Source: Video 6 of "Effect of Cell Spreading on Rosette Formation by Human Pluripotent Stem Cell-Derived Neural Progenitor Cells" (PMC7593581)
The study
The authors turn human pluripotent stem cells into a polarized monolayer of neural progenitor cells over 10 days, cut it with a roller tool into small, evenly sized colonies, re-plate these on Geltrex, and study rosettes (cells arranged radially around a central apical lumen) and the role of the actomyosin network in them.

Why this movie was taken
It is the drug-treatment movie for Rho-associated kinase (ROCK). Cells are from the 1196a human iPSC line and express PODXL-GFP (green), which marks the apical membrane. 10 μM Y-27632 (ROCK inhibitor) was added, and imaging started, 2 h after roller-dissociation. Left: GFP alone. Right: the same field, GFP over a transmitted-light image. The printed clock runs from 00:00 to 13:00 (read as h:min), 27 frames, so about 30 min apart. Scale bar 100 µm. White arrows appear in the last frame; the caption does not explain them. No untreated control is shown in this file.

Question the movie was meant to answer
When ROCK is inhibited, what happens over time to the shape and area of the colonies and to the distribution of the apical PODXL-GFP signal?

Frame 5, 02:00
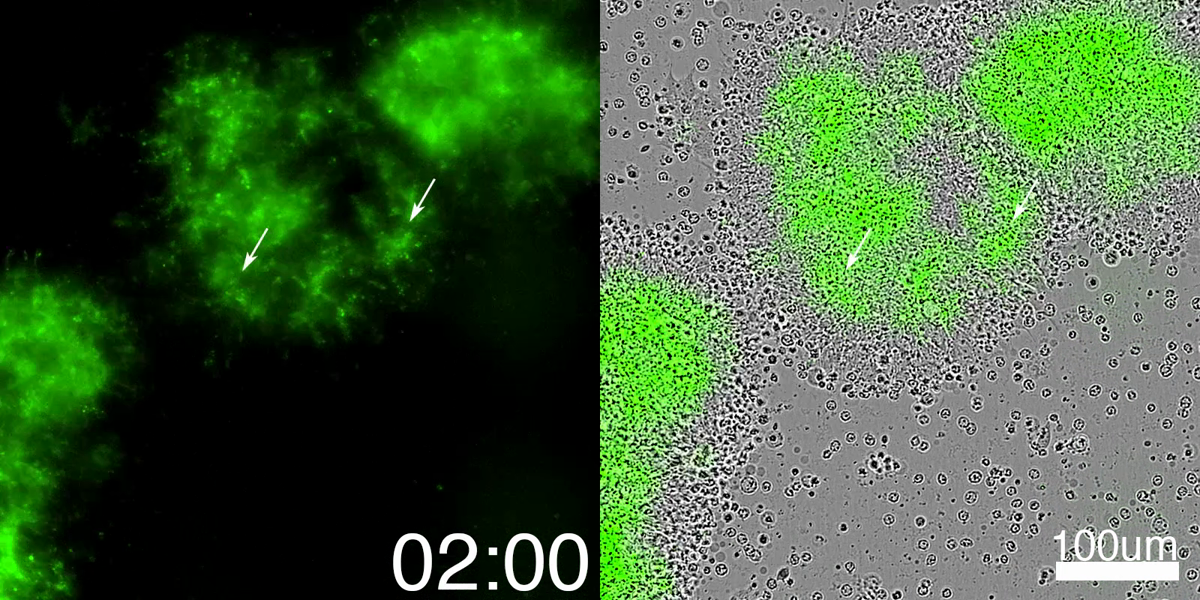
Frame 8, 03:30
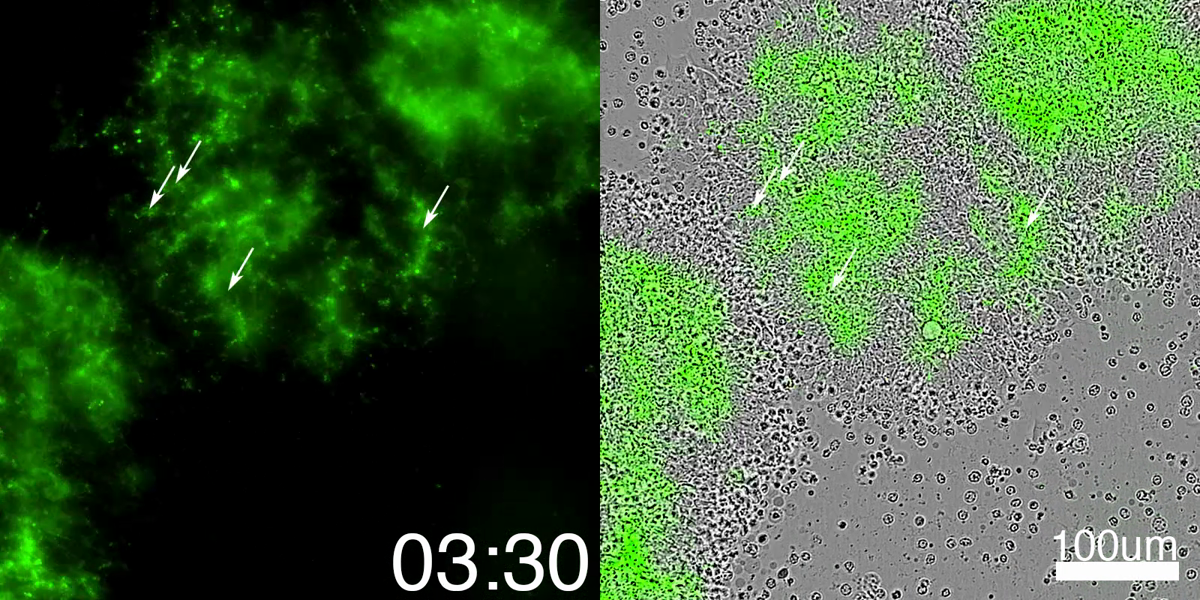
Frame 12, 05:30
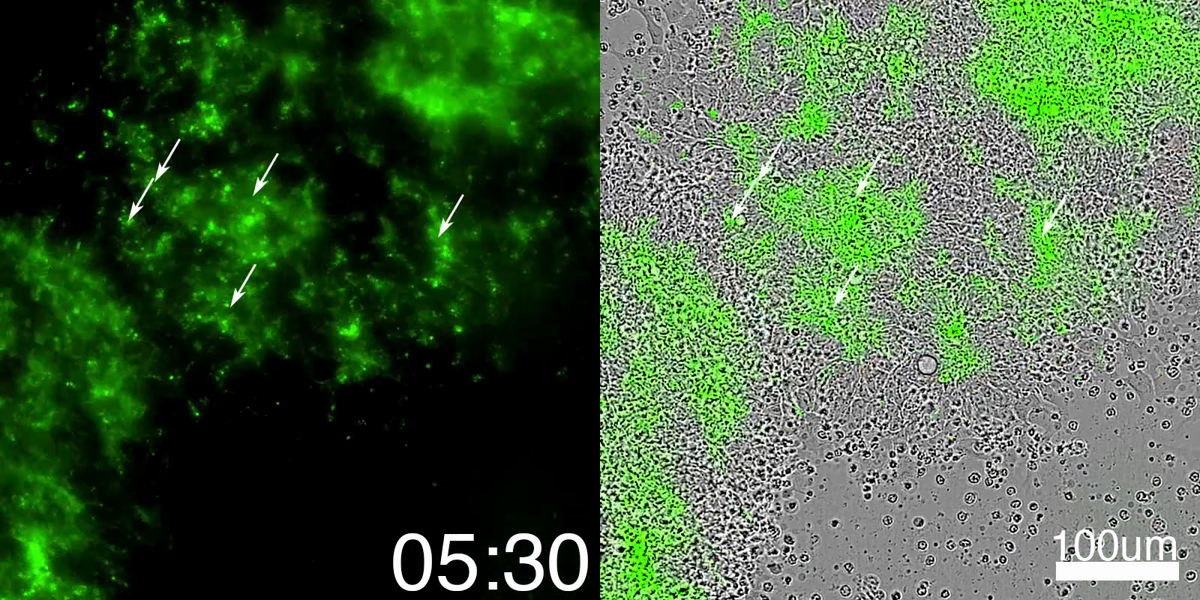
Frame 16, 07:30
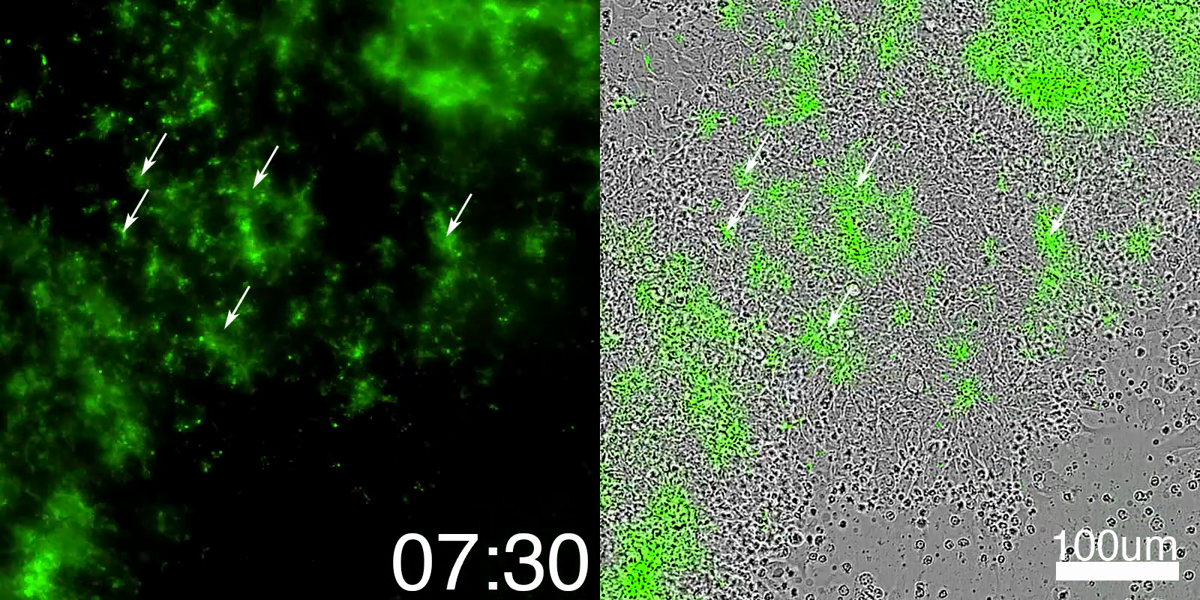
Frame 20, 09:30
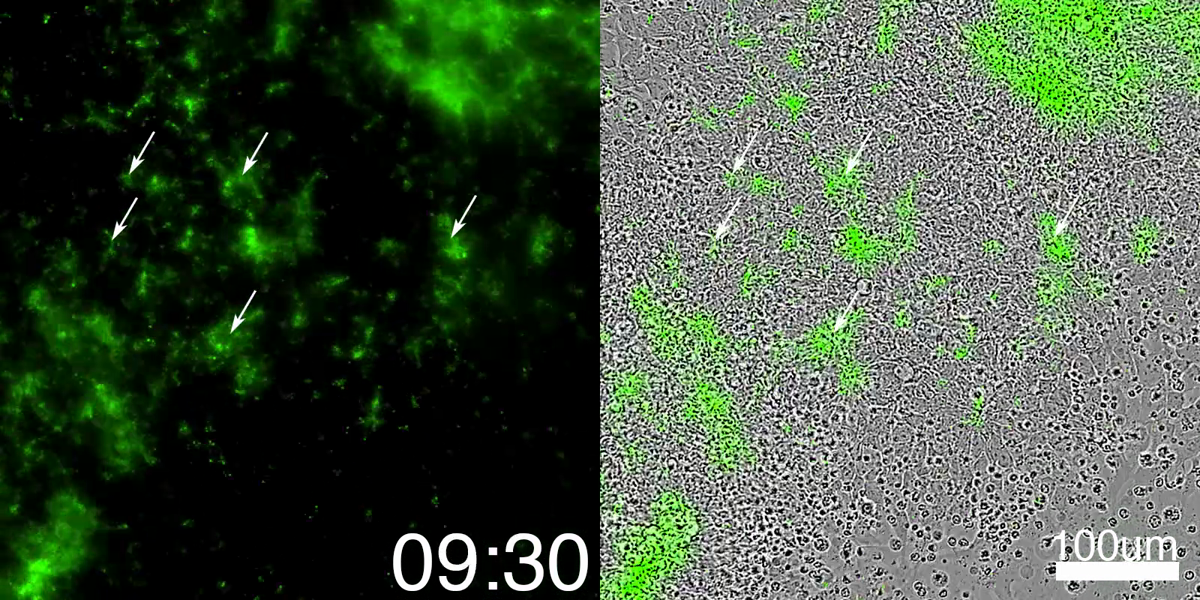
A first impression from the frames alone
A PODXL focus appears in outgrowth outside the original colony outlines and persists. Seen: this place has no resolved PODXL at 00:00-01:00. Faint strands appear near 02:00-02:30, a loose patch by 03:00-04:00, and a compact focus by about 07:00 that survives to 13:00. The notes describe the border as PODXL-poor and later foci as remnants of older islands, and do not discuss this one. Inference: emigrated cells may rebuild a shared apical domain without ROCK activity, or a small cell group may have carried apical membrane out from the upper-right colony. De novo assembly would mean ROCK is not needed to start an apical focus, only to make a large one.

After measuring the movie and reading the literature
New apical spot is probably a colony fragment
In human neural progenitor colonies spreading with a ROCK inhibitor, one bright apical spot outside the starting outline was probably not built from nothing: its signal runs back without a break to the colony's own apical edge, which moved out, gathered and lost its link.

What cannot be tested comes first. No cell or membrane patch can be followed singly in this 30-min widefield movie, so the origin of the focus is inferred from continuity of signal, in one focus of one ROCK-inhibited movie.

The object is real. A compact PODXL-GFP focus sits beyond the starting outline of the upper-right colony and lasts to 13:00. At 00:00 its place has no apical signal because no colony cells are there yet.

As the lower rim of the colony spreads, a lobe of its apical signal moves with it. A shoulder at 01:00 becomes a barely resolved peak at 01:30, then a clear ridge moving about 12 px (10 um) per frame to 03:00. The brightest path joining it to the colony is 96% of its peak at 01:30, 72% at 02:30, 49% at 03:30 and 10% by 09:30. Tracking forward from 01:30 reaches the final focus for 5 of 5 search radii. The cell front is ahead of it throughout. So the simplest reading is that inherited apical sheet was carried out, gathered and lost its link.

Several measurements pull the other way. Core signal rises about 1.8-fold from 02:00 to 07:00. Signal within 50 px falls, then partly recovers at 04:30 before falling again. Faint puncta lie ahead of the ridge at 01:00-01:30, and a right-hand lobe joins the focus between 06:00 and 08:00. Addition of new or neighbouring PODXL therefore remains possible; a start from nothing is less likely.

I do not extend this to other foci. Of 43 outside foci in this movie, automatic round-trip tracking worked for 12-14, and in Movies 2 and 7 it did no better than, or was hard to tell from, random starts. What does repeat, in 2 of 2 other PODXL movies, is simply that late foci lie outside the starting outline, including without drug. Such a position is thus not a sign of ROCK inhibition.

The source paper covers the biology. Uniformly apical colonies resolve into foci as they expand (Fig. 3C). With ROCK-i there are more and smaller foci, with ZO-1 and p-MLC, on plain and patterned substrates (Figs 4F-K and 5A-C, Supp. Figs 4-6), and the authors conclude that initiation increases. Knight et al. report rosettes with ROCK inhibitor in forebrain but not spinal tissue.

Verdict: observation confirmed; carried-out apical membrane favoured; de novo assembly not supported. Whether ROCK has any role in this event is untested.

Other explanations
1) De novo assembly by emigrated cells, about 8%: for, faint PODXL ahead of the ridge at f3-f4 and the core gain; against, these puncta are 30-48 counts while the ridge is 76-110 and the ridge itself is continuous with the colony. 2) Mixed: inherited seed plus newly delivered PODXL or recruited puncta, about 8%; not excluded by checks. 3) Material from the out-of-focus glow landing, about 2%: the glow is centred near y 290-300 and fades while the ridge arrives from above. 4) Dead cell or debris, about 2%: no matching bright body in transmitted light, shape changes over 10 h. Display effects: saturation in f1-f3 (7.5, 5.4, 1.7% of pixels) hides colony structure, and the fall of total green (1544 to 411, x10^4) inflates late contrast; neither makes the focus.

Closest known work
Nearest: PMC7593581 (source, opened): same system and drug, sheet resolving into many small foci and more initiation with ROCK-i. Left over: only the traced path of this one focus. PMC6205811 (Knight 2018, passages opened): ROCK inhibitor in micropatterned forebrain tissue still permits rosettes, with single-rosette efficiency moved to smaller tissues, but abolishes them in spinal tissue; no live apical tracking in the passages read. PMC10340169 (passage opened): ROCK inhibitor only as plating aid, not informative. PMC6633395 (search opening only, a check, not opened): ROCK inhibition enlarges apical areas in mouse neural tube.

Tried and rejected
Withdrawn after a null test: the earlier use of two Movie 2 foci and of the second main-movie focus (469,297 at f27) as traced cases. Back-tracking drifts into bright areas from random starts as well: random starts ended inside the f1 outline in 27-37 (main), 60-71 (Movie 2) and 53-57 (Movie 7) of 100. Peak positions before f4 are not used as a distinct object, as the 16 px tracker steps by its limit. Automatic transmitted-light front failed at f1-f3. Counts outside the outline are a presence check only: exposure, colony size and punctate dots differ. First script failed on an import. Withdrawn wording: that no PODXL appears ahead of the ridge; faint puncta do.

